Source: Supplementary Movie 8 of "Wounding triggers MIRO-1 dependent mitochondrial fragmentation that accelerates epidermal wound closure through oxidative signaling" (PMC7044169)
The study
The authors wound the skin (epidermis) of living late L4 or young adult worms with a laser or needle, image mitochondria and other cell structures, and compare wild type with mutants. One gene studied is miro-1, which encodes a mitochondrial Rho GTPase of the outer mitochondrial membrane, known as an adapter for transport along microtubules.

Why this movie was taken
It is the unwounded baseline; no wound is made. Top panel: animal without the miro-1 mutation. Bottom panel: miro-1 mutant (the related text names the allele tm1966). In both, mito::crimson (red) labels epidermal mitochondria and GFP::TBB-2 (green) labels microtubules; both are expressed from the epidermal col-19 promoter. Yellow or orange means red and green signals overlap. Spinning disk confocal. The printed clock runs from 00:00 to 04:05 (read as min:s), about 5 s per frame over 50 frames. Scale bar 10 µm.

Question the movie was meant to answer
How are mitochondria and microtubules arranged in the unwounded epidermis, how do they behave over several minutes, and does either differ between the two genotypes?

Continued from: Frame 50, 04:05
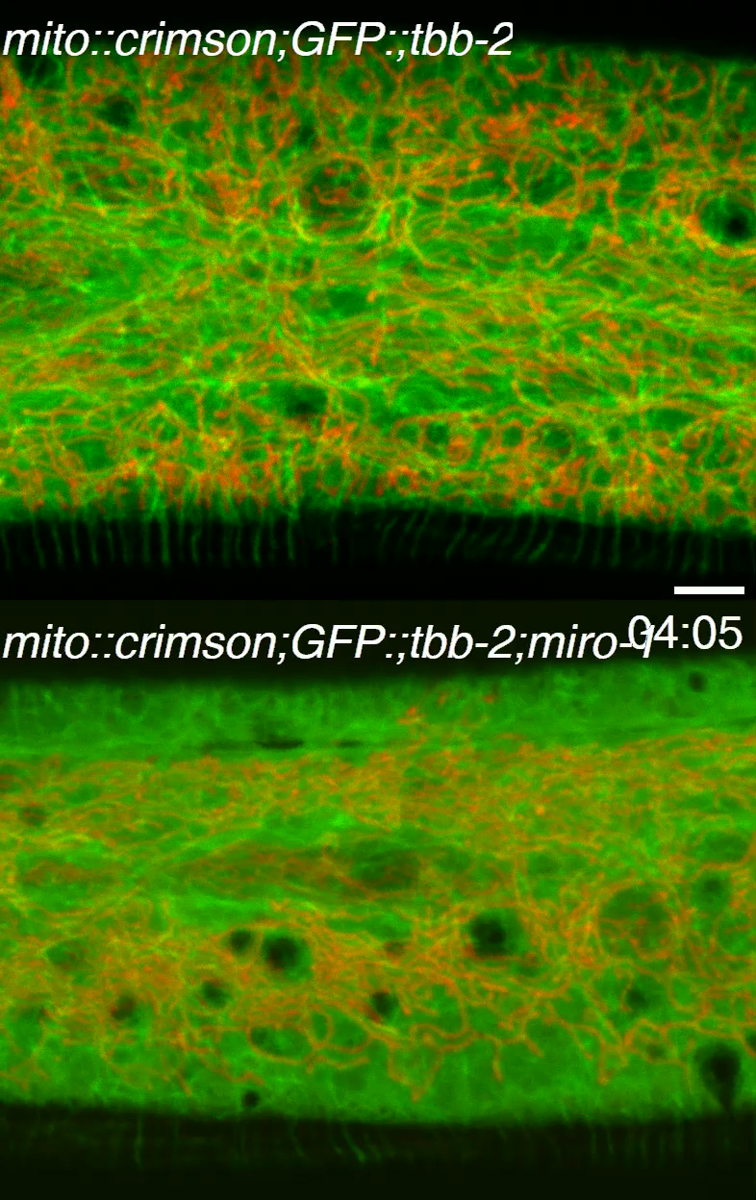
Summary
The worm epidermis is a syncytial sheet in which mitochondria share a cytoplasm crossed by microtubules that probably guide and hold them. At 00:00, mitochondria in the intact animal form a dense, branched network reaching both edges. In the miro-1 mutant they remain long tubules but leave both margins sparse, thinning on one flank to looped, free-ended strands. The strong overlap at the start drops within about ten seconds, as a mitochondria-shaped signal in the GFP channel bleaches, so it does not report attachment or detachment.

Both networks then hold their overall layout but remodel locally. In the mutant's sparse flank, where single tubules can be followed, a small mitochondrion joins a looped tubule by 00:25, a loop opens at about 00:30, a tubule breaks from its junction at 01:55, and an isolated rod is left by 03:05. A small mitochondrion runs about 2.4 µm in 5 s at 02:30–02:35, probably fuses with a tubule tip, and a similar one is free again at 03:15. In the intact animal, a link is lost by 01:35, and microtubules beside a rounded space draw into a star at 02:45 and give way to short bundles by 03:55. A body twitch at about 03:30 moves its mitochondria and microtubules together.

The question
The movie answers this partly. Arrangement differs: mitochondria fill the intact sheet to its edges but leave several micrometres of the mutant's margins bare, at 00:00 and still at 04:05. Two other miro-1 recordings from the study, Supplementary Movies 6 and 10, also show mitochondria stopping short of the edge before wounding, which makes an accident of one animal less likely. Microtubules form a web with longitudinal tracts and circumferential bundles in the intact animal; the mutant keeps both, within more diffuse tubulin. Behaviour does not clearly differ: both networks are stable as a whole, and the mutant still shows one fast run and likely fusion and division. The denser intact network hides such events, so their rates cannot be compared. After the first seconds the fine patterns of the two signals barely correlate, so attachment is not shown. Drifting focus and body orientation also prevent assigning the sparse margins to lost MIRO-1 transport.

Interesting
1. On the mutant's sparse flank, tubules open into sheet-like patches with bright rims, one about 7 µm across by 04:05. They could be flattened mitochondria, perhaps from light stress, or rings with unresolved membrane. Confidence in the change is high, in its cause low. Lower light doses, super-resolution imaging and matched sparse areas of intact animals would test this.

2. Fine circumferential microtubules project past the mitochondria-rich sheet in both animals. They lengthen in view in the intact one, while in the mutant they shorten until about 02:20 and then partly recover, so focal drift probably explains both. They probably lie in epidermis over muscle, known to be only about 50 nm thick (PMC5053806), where mitochondria could hardly fit. Confidence is moderate. A muscle marker and electron microscopy could test this.

3. The mutant's GFP::TBB-2 looks more diffuse, as it does in the miro-1 animal of Supplementary Movie 10 compared with the wild type of Movie 9. This could mean more free tubulin, or only different expression, depth or display scaling. Confidence is low. Matched intensity measurements, FRAP, end-binding-protein comets and miro-1 rescue in several animals would distinguish these. Small rounded spaces that grow clearer in the mutant also occur in both of those recordings, so they are probably ordinary organelles.

